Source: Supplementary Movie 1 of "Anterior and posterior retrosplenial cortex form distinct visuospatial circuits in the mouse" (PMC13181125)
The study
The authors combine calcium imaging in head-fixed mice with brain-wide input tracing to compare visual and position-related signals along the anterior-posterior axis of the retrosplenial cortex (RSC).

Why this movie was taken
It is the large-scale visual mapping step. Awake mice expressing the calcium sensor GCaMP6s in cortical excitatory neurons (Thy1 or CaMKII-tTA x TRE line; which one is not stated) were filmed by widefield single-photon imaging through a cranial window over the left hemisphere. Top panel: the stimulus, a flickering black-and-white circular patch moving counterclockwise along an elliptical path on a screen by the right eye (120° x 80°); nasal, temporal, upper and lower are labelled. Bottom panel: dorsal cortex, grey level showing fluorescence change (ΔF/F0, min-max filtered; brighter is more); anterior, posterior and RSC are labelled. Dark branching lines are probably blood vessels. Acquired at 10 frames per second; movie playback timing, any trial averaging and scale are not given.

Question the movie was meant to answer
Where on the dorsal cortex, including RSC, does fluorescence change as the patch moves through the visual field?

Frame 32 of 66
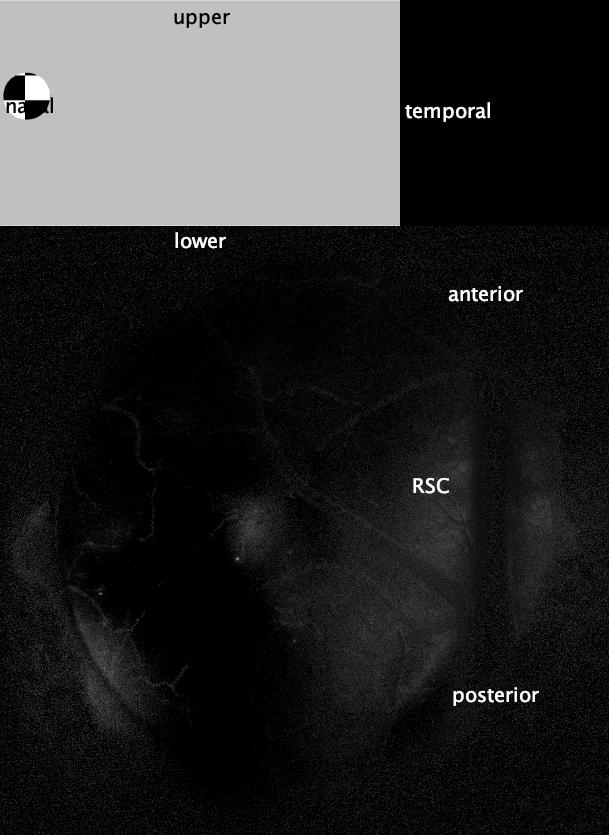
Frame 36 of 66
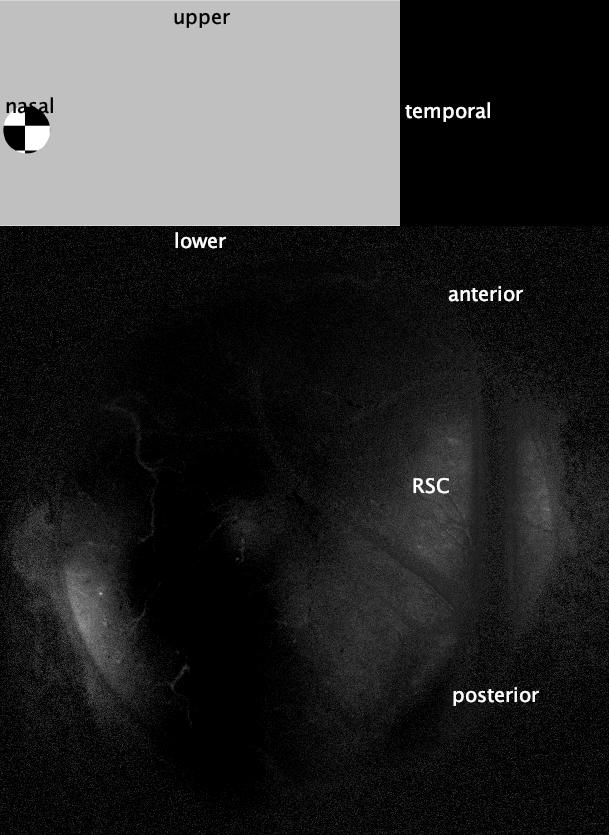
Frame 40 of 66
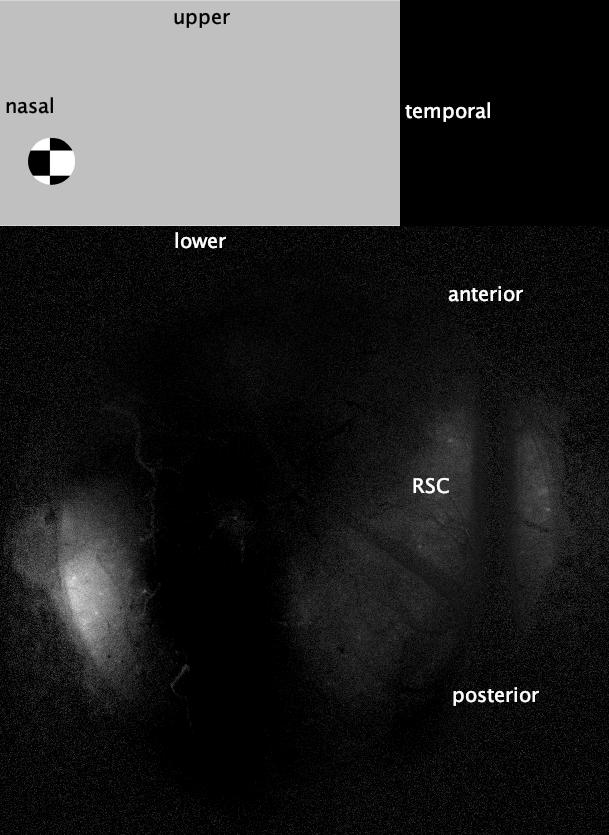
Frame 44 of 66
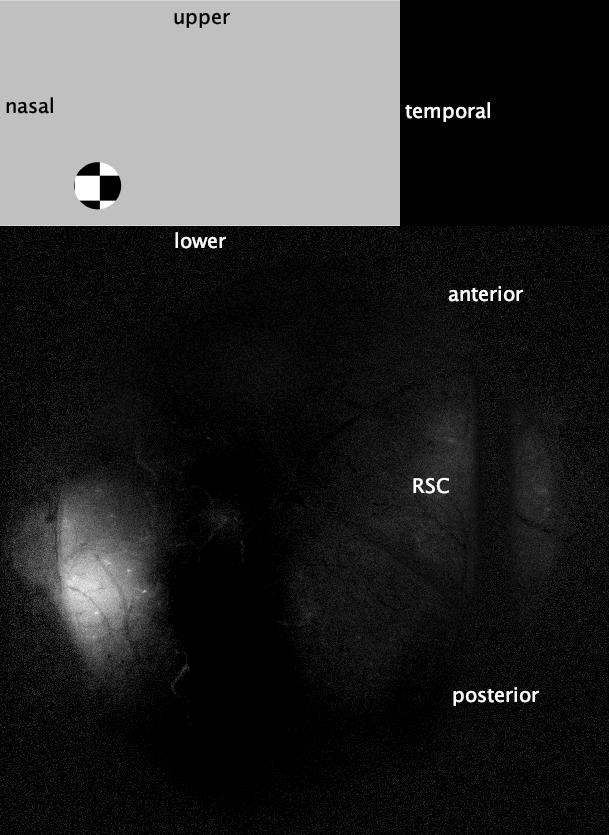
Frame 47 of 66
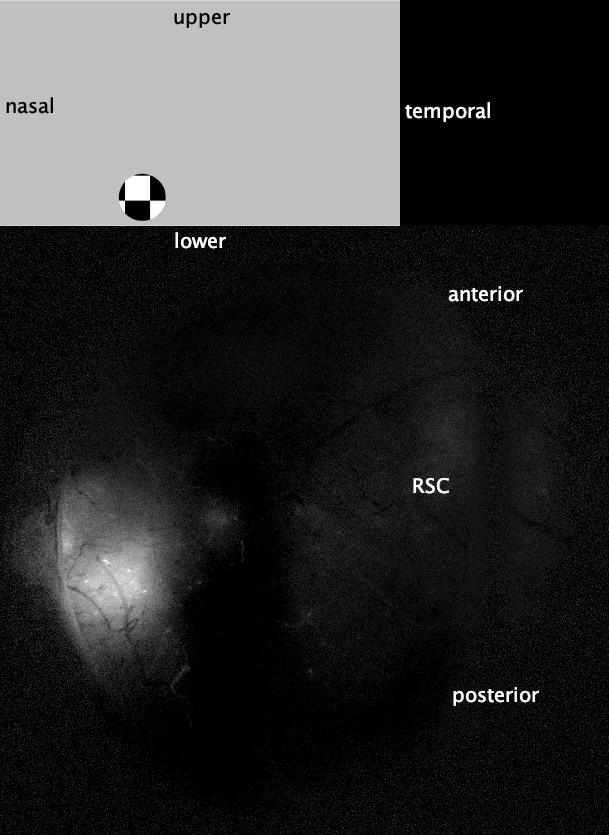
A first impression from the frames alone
The two sides of the midline brighten and fade together around nasal stimulation. Seen: the strip across the midline appears by about frame 28-30, is strong at 34-38 and fades with left RSC while left lateral visual cortex keeps brightening. Inference: nasal, near-binocular positions may engage both RSCs through left-eye input or callosal links. If it is real visual tuning, RSC may represent the space ahead bilaterally. Arousal or movement locked to this part of the cycle, or a shared blood-volume change, would look the same.

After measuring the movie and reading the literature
Cortex beside the midline brightens on both sides
When a flickering patch passes near straight ahead of one mouse, the retrosplenial cortex and the tissue across the midline brighten and fade together, but the movie cannot tell vision from running, eye movement or blood changes tied to the same moment.

First, what is missing: nothing here records running, pupil or gaze per frame, covers the left eye, reverses the patch or corrects for blood. The cause therefore cannot be decided.

What is seen, in one animal and one rotation, is clear. As the patch crosses the nasal side, dorsal retrosplenial cortex (RSC) left of the midline and a strip beyond the sagittal sinus brighten together, peak at frame 36 at nearly equal display level (62 and 61), and fade while lateral V1 is still rising to frame 44. In the strip 66 of 66 blocks peak in frames 33-40, on the left 87 of 88, in V1 0 of 98. The strip exceeds both the sinus and the tissue to its right in 24 of 24 rows, so it is a local signal rather than a left-side tail. That it is right RSC is inferred from position.

Several measurements narrow the claim. The strip correlates equally well with the right edge (0.987), with lateral RSC (0.97), and about 0.90 with far-lateral visual tissue on the left. Removing lateral RSC cuts the left-right correlation to 0.43. Frontal, sinus and V1 traces together explain 94% of it without any RSC trace. A broad medial signal is therefore a large part of the event. A right-side lag of about one frame at mid level disappears posteriorly and depends on threshold, so I do not interpret it.

Across animals the support is modest. Supplementary Figure 5 shows tissue right of the sinus in 6 of 8 animals; by eye its phase matches left medial RSC in 3 of 6, roughly in 1, and less in 2. In animal 7 the shared phase is upper-field, so a nasal preference is not general.

A cycle-locked state change became more plausible on review. Supplementary Figure 7B shows mice speeding up under temporal-to-nasal gratings and staying slow for the reverse; the patch moves temporal-to-nasal up to frame 34. Whether this weak patch does the same is untested, and frontal cortex alone explains only 5% of the strip.

The paper plots the strip but does not discuss it in the passages found. The nearest opened work reports bilateral activity strongest near the midline, alongside one-sided V1 and PM responses. What remains new is only its appearance in RSC during patch mapping: a new case of a known kind. A bilateral visual code for frontal space stays possible, at about 0.15.

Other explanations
1) Running, arousal or eye movement alone, 0.25 (raised). For: Supplementary Fig. 7B shows speed climbing during temporal-to-nasal gratings, to about 12 cm/s by 3 s and near 15 after, but staying near 6 for nasal-to-temporal (n=20 sessions). Here the patch moves temporal-to-nasal until frame 34, so speed could peak near the rise (inference: gratings, not this patch). Shared jitter fits. Against: frontal cortex alone explains 5% of the strip; animal 7 at 4.1 cm/s mean still has similar sides. 2) Purely visual bilateral drive by frontal space, 0.15. For: nasal timing; V1 is retinotopic in the same cycle. Against: the pair's preferred phase differs between animals (blue-cyan in 2 and 6, upper-field green in 7); no eye was covered. 3) Blood volume, 0.06: no correction found in Methods passages; sinus trace differs (correlation 0.74). 4) Scattered light, 0.03: separate peak argues against, but the correlated right edge shows some spread light. 5) Filter artefact, 0.01: the strip is also in Fourier amplitude maps.

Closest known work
Nearest: PMC6510533 (opened): both-hemisphere widefield; ongoing activity bilateral, strongest near the midline; lateral stimuli evoke unilateral V1 and PM responses in the first 150 ms. Same: medial bilateral coupling. Left as new: seen in dorsal RSC during a rotating-patch map, locked to nasal positions in one animal. PMC7438634 (opened): medial caudal RSC cells prefer more binocular, nasal space; one hemisphere analysed. PMC5218535 (opened): retinotopy extends into retrosplenial cortex; no left-right comparison in passages read. PMC7350895 (opened): monocular grating with RSC and both V1s; no nasal test or left-right RSC comparison in passages read. PMC5869903 (abstract only): callosal input in a retrosplenial column, a possible route.

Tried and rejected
Repeated frames: none. Whole-frame brightness: frontal alone explains 5%. V1 spill: V1 peaks 8-16 frames later. Scatter as sole cause: 24 of 24 rows show a separate peak. Uniform right-side lag: not kept; it vanishes posteriorly and changes with threshold, so my earlier reading of it as missing upper-field drive is withdrawn. Shared anterior-posterior fading as proof of homotopic coupling: weakened by variable fall lags. Mirror of the early posterior-left response (frames 8-15): inconclusive, tissue barely in view (maximum about 9). Supplementary Fig. 5 phases: by eye only.

